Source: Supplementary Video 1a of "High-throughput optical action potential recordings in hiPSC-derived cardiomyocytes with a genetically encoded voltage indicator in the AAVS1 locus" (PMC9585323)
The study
The authors characterise human induced pluripotent stem cell lines carrying a genetically encoded voltage indicator, VSFP, driven by the CAG promoter in the AAVS1 safe harbor locus. They differentiate the cells into heart muscle cells and image them in 2D and in 3D heart patches.

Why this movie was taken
It is part of the basic description of the indicator in ventricular cardiomyocytes, here day 60 of differentiation, from the homozygous line (both AAVS1 alleles carry VSFP). VSFP is a voltage-sensing domain fused to Clover (a GFP variant) and mRuby2 (an RFP variant); depolarization is designed to increase energy transfer from green to red. This single panel shows the GFP channel only; the RFP channel is a separate movie. No drug or electrical stimulation is mentioned for it. Scale bar 50 µm. Frame interval and duration are not stated, and no clock is printed.

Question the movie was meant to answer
Where is the green indicator signal found in these living cells, and how do the cells and the signal behave over time?

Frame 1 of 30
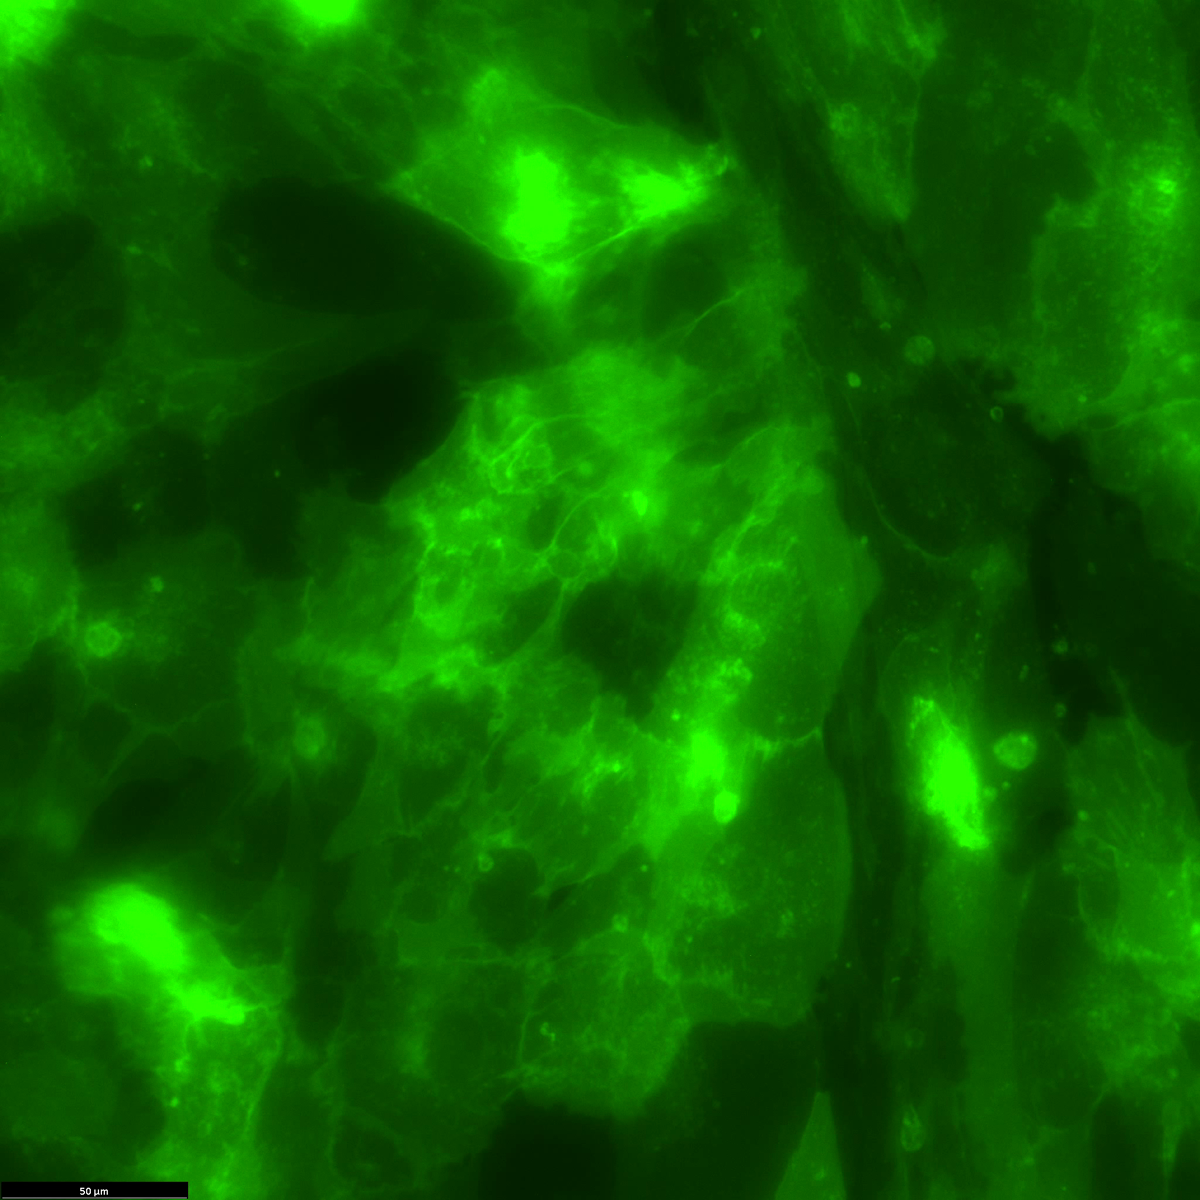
These are human iPSC-derived ventricular cardiomyocytes, grown as a connected sheet and carrying VSFP, a voltage-sensing domain anchored in the membrane and linked to Clover and mRuby2. In cardiomyocytes generally, sodium and calcium entry depolarizes the membrane, gap junctions pass the excitation on, and calcium released from the sarcoplasmic reticulum makes the myofilaments shorten. Depolarization should move the sensor so that Clover passes more energy to mRuby2, making Clover slightly dimmer with each action potential. Contraction also shifts and thickens cells, so one channel alone cannot cleanly separate voltage from movement.

Here the cells lie spread and in contact, and Clover traces thin lines where neighbours meet, as expected for a plasma-membrane protein. It also fills broad cell faces, seen from above through out-of-focus light, and marks granular and ring-like structures inside cells, probably protein in transit through or held in internal membranes. Brightness varies strongly between cells although all should carry both VSFP copies; uneven CAG activity, cell thickness or overlapping, rounded cells could explain this. The darkest areas may be gaps or weakly expressing cells. CAG is not heart-specific, so signal alone does not identify cardiomyocytes. One frame cannot show whether the sheet is resting or mid-beat.

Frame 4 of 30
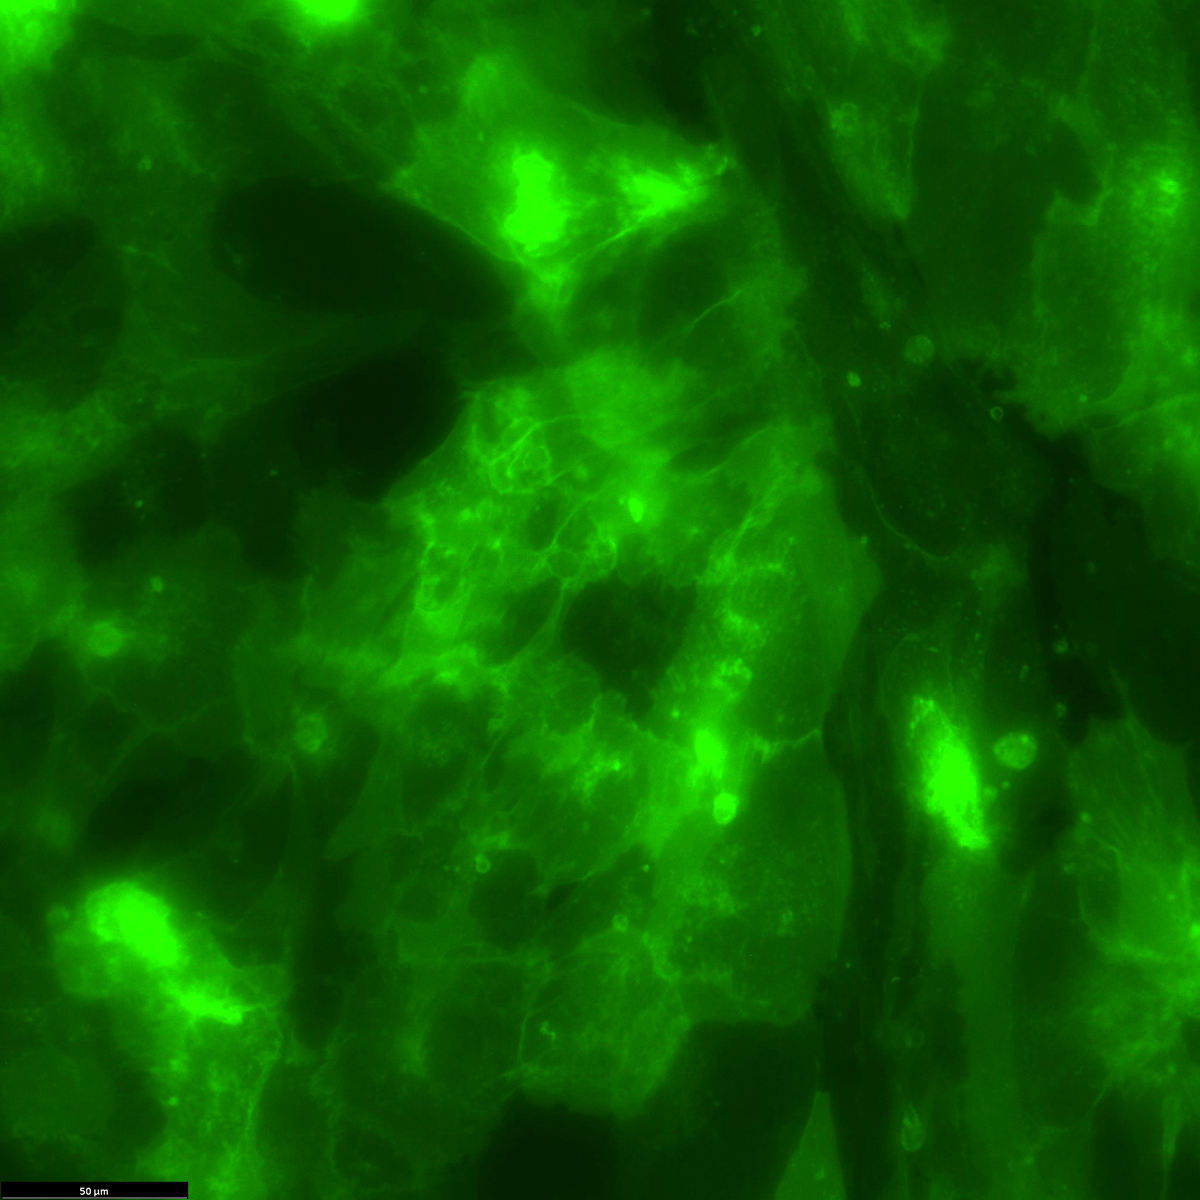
The sheet first settles by a small step, holds still, then shifts abruptly in the last step, most likely as at least some of its cells contract or relax. The settling, about 1–1.5 µm in the strongly labelled lower-left cell, suggests that the movie opened late in an earlier movement. In the last step a bright internal spot in the central cluster moves by roughly 2 µm while the elongated, strongly labelled cell beside the dark strip stays put. Such unequal movement argues against stage drift and suggests that active cells pull on quieter or better anchored neighbours. A ring-like structure among the left-hand cells blurs, so the tissue probably also moves in depth.

Clover dims by about 2–3% averaged over the whole field and by about 5% in the upper cell. Depolarization would lower Clover through energy transfer to mRuby2. Defocus spreads light without removing it, so it should alter single cells more than the field average, but one dim frame cannot settle the cause. Membrane lines and internal labelled structures persist, so VSFP distribution has not visibly changed. Whether this is shortening or recoil remains open.

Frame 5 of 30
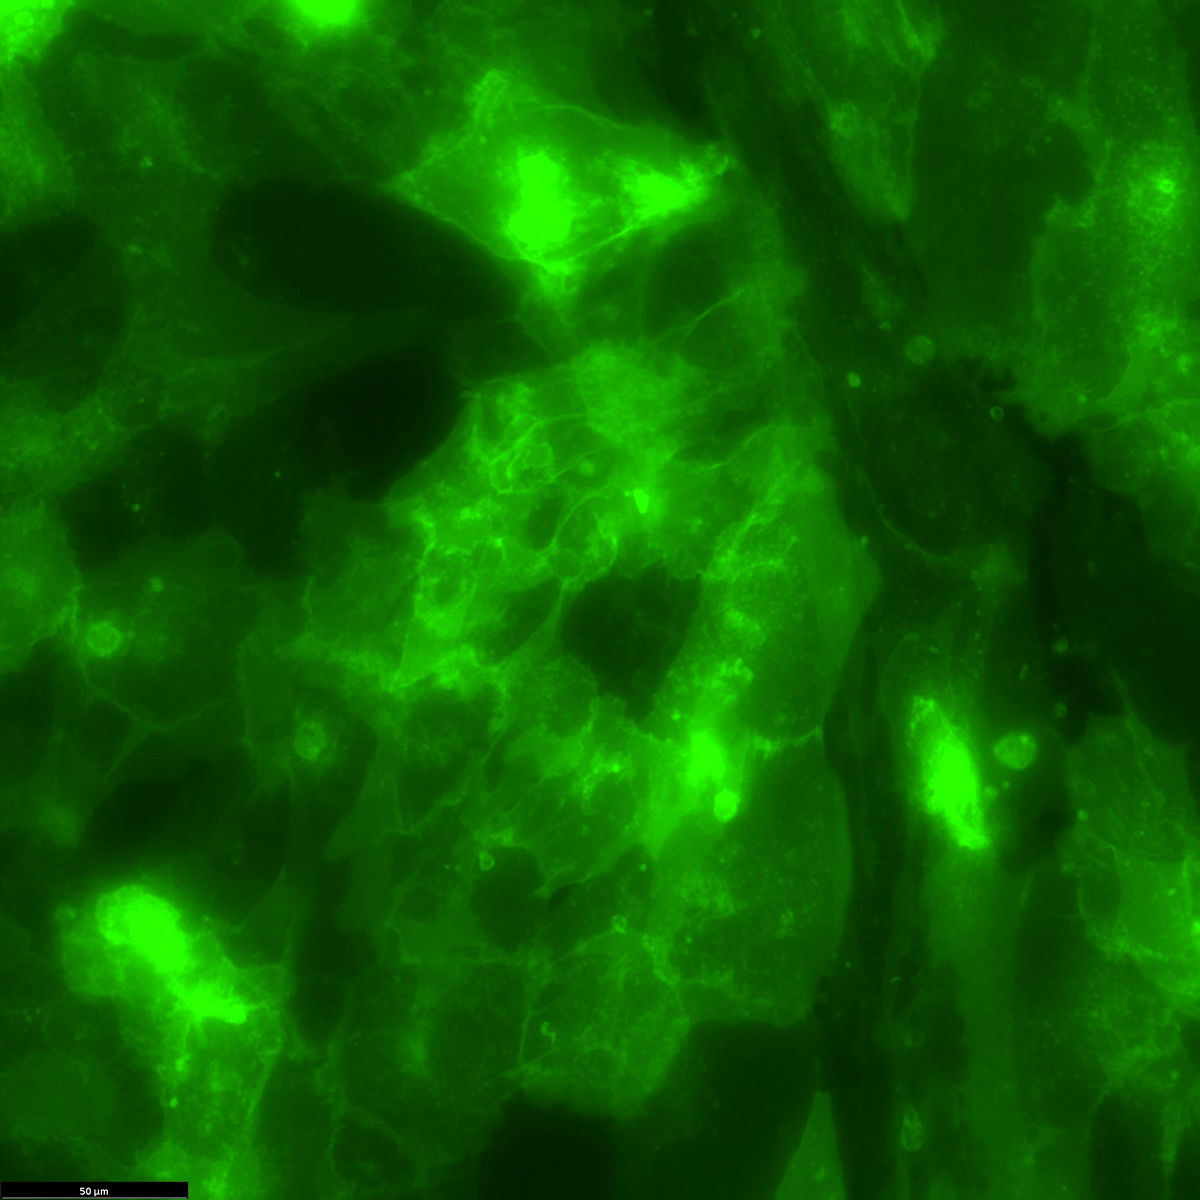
The sheet recoils to the place it held before the last shift, so that shift was a brief contraction and this is its relaxation. The strongly labelled lower-left cell moves about 3 µm back toward the centre and the bright internal spot in the central cluster returns by a similar amount, both to within a fraction of a micrometre of their earlier resting positions. The elongated cell by the dark strip never left its place. This repeats the unequal pulling seen before.

Clover regains about 2% over the whole field and about 5% in the upper cell, almost back to the previous rest level, so the dimming was reversible and not bleaching. Membrane outlines sharpen as cells return to focus, which explains part of the upper cell's gain. It does not easily explain a change in the field average: in the separate mRuby2 movie of the same cells, similar displacements change the upper cell by up to 3% but the field average by hardly 0.3%. Repolarization, which reduces transfer to mRuby2, is therefore a likely contributor.

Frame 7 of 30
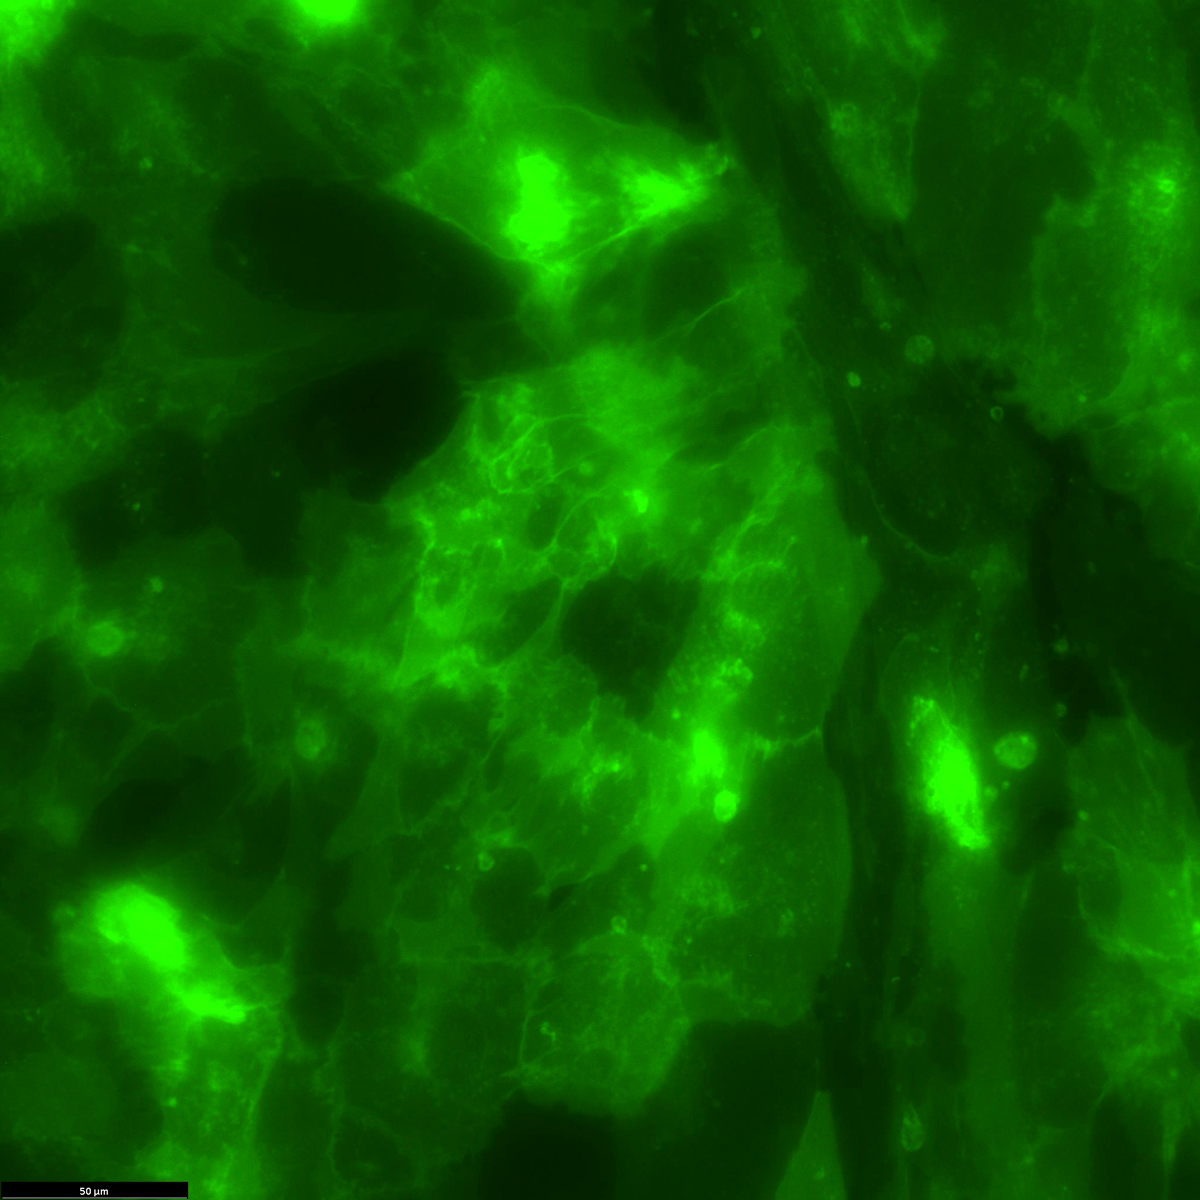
The sheet rests for one frame and is then caught at what is most likely the start of a new beat, with its cells electrically excited but hardly shortened. The bright internal spot in the central cluster smears but shifts by no more than about 0.5 µm, and the ring and the lower-left cell among its left-hand neighbours move by less than about 1 µm. The elongated cell beside the dark strip stays anchored.

Clover nevertheless dims over most of the field: about 2% on average, 3–4% in the upper cell and in cells beyond the strip, and about 1% in the anchored cell. The fall is as large as in the earlier displaced frame although the tissue has barely moved, so dimming does not simply follow movement. Depolarization passing more energy to mRuby2 fits well, because excitation normally leads shortening. Outlines soften at the upper cell and the outermost ring, so some fast motion or depth shift is present too. VSFP's pattern on borders and internal membranes is unchanged. Without a frame interval, beat rate cannot be derived.

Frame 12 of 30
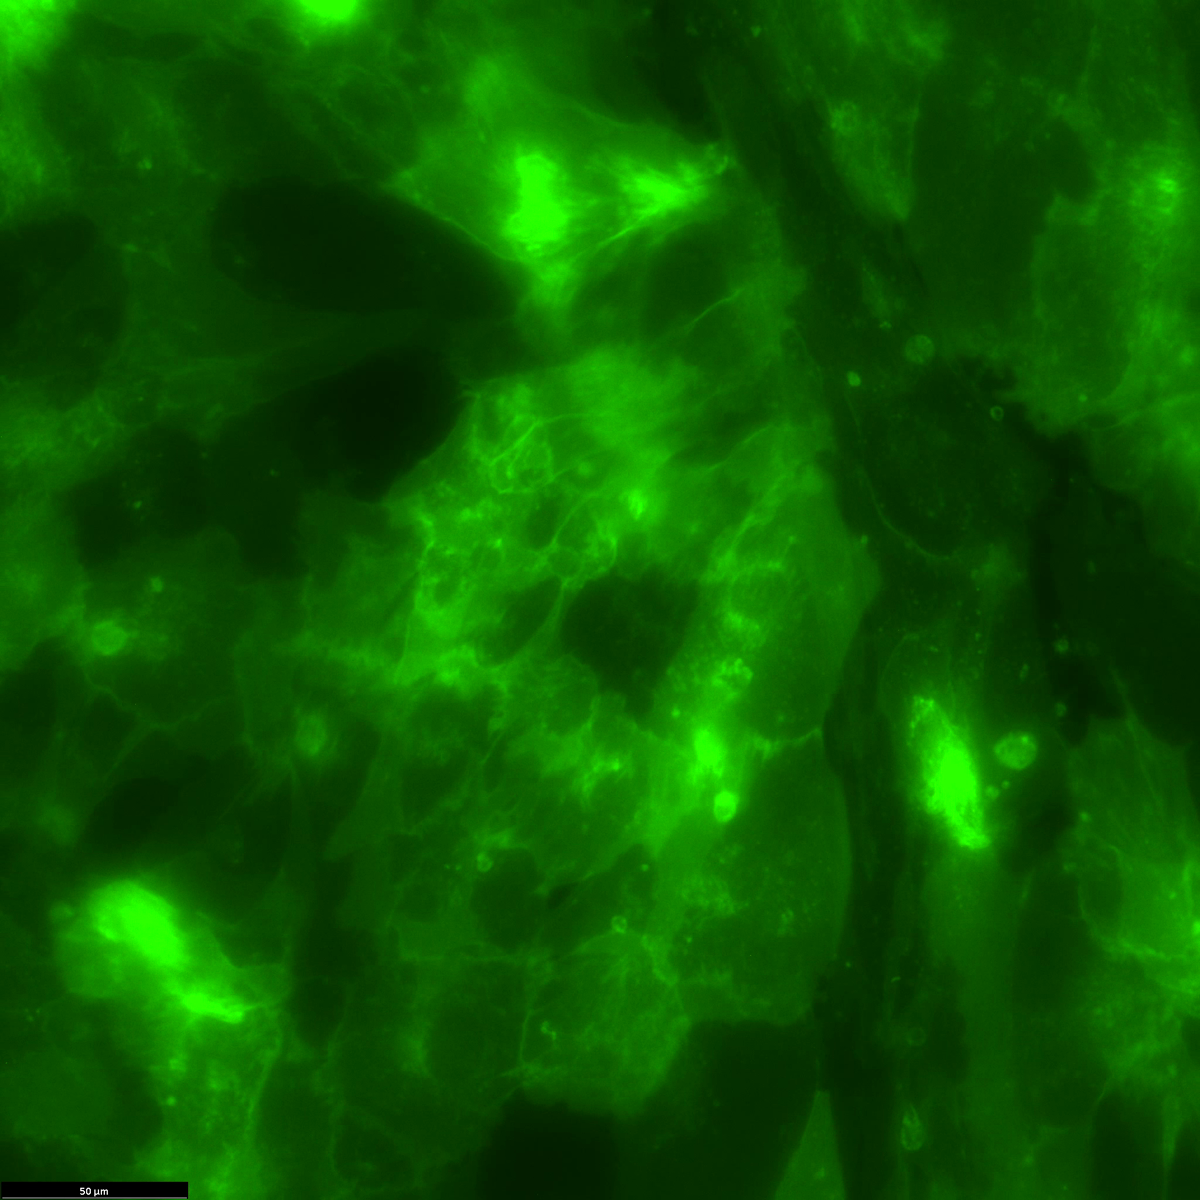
The sheet is caught twice more in displaced states, and Clover separates them into different moments of a beat, which strengthens the case for repeated spontaneous beating. The cells first settle, are displaced for one frame, hold at rest for two, and are displaced again at the end. In both displacements the central spot moves a little over 1 µm toward the left-hand cells, the ring there moves about 1 µm toward the cluster, and the lower-left cell is drawn about 2 µm outward. The elongated cell beside the dark strip stays anchored.

Clover falls by only about 1% over the field in the first displacement but by 4% in the second, with 6% in the upper cell, 4% in the central cluster and 2% in the anchored cell. Similar movement with such different dimming argues against focus or thickness as the main cause. The first frame is probably late relaxation, when membranes have largely repolarized but cells have not fully recoiled. The second is probably early shortening, while they are still depolarized. One whole excursion fits within two frame intervals, so sampling is too sparse to judge rhythm.

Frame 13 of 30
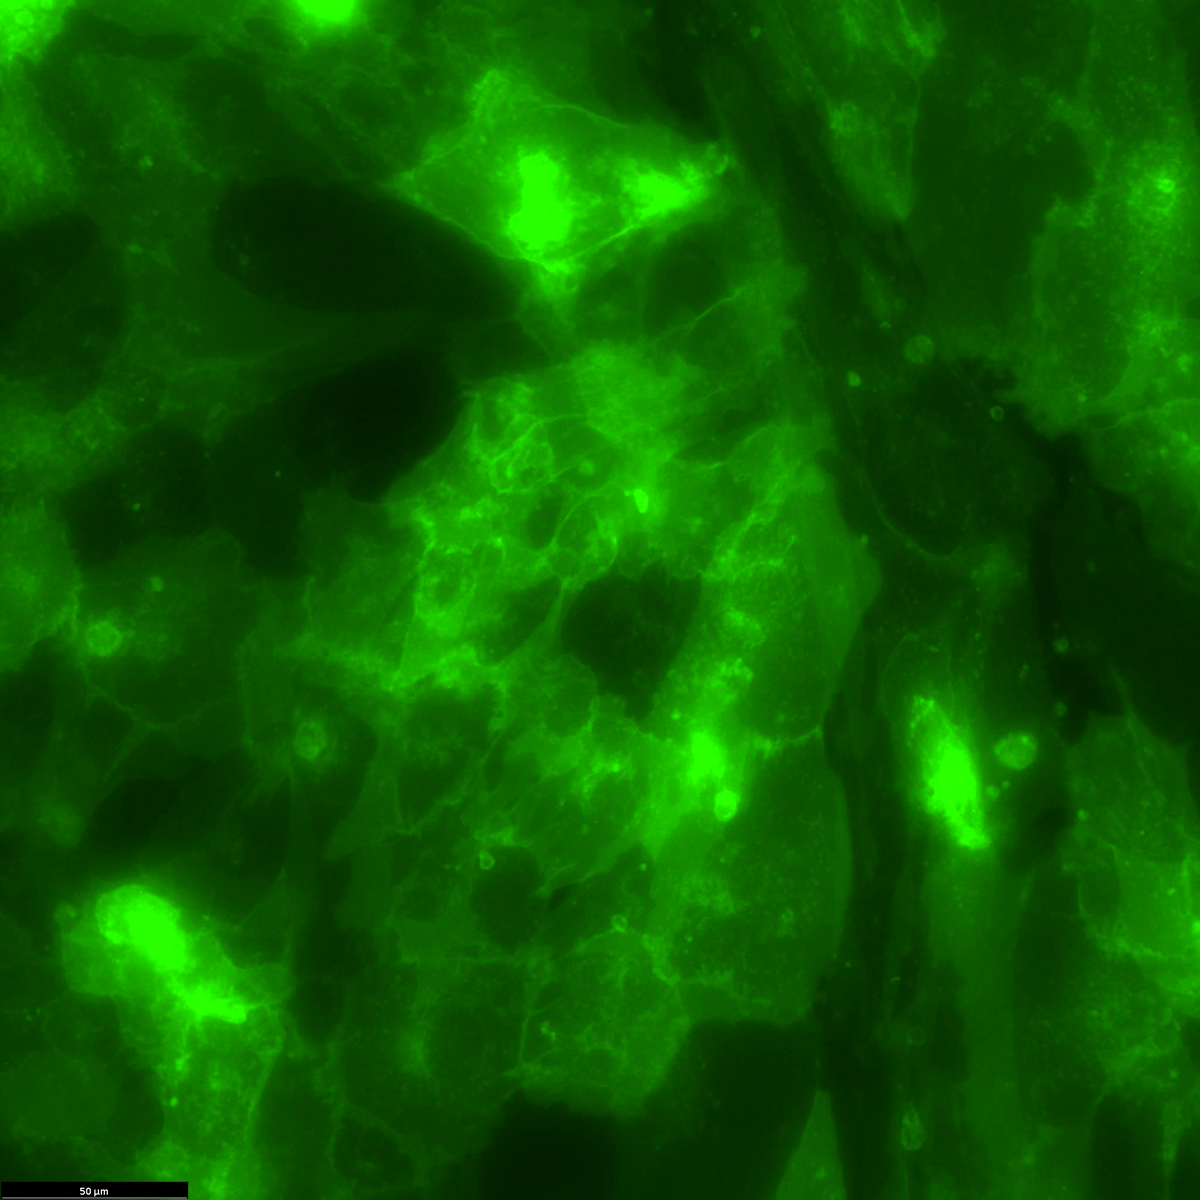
The sheet relaxes from the displaced state of the last note within one frame interval, and its cells recoil toward their earlier resting positions. The bright internal spot in the central cluster and the ring-like structure among the left-hand cells move apart by about 1–1.5 µm each, while the elongated cell beside the dark strip stays anchored. The strongly labelled lower-left cell recoils the opposite way from the nearby ring, about 2–2.5 µm toward the centre, so the tissue probably has more than one site of pull rather than a single contracting centre.

VSFP again outlines the borders of the upper cell and the membranes in the central cluster, and the smeared spot becomes compact. The earlier smear probably includes fast motion during exposure as well as defocus. Clover brightens by about 4% across the field, including about 2% in the cell that does not move, as repolarization would predict. Sharpening explains only part of the gain in moving cells. Recovery to just below the previous rest level shows that the dip was not bleaching, though a slow fade of about 0.5% per frame runs underneath.

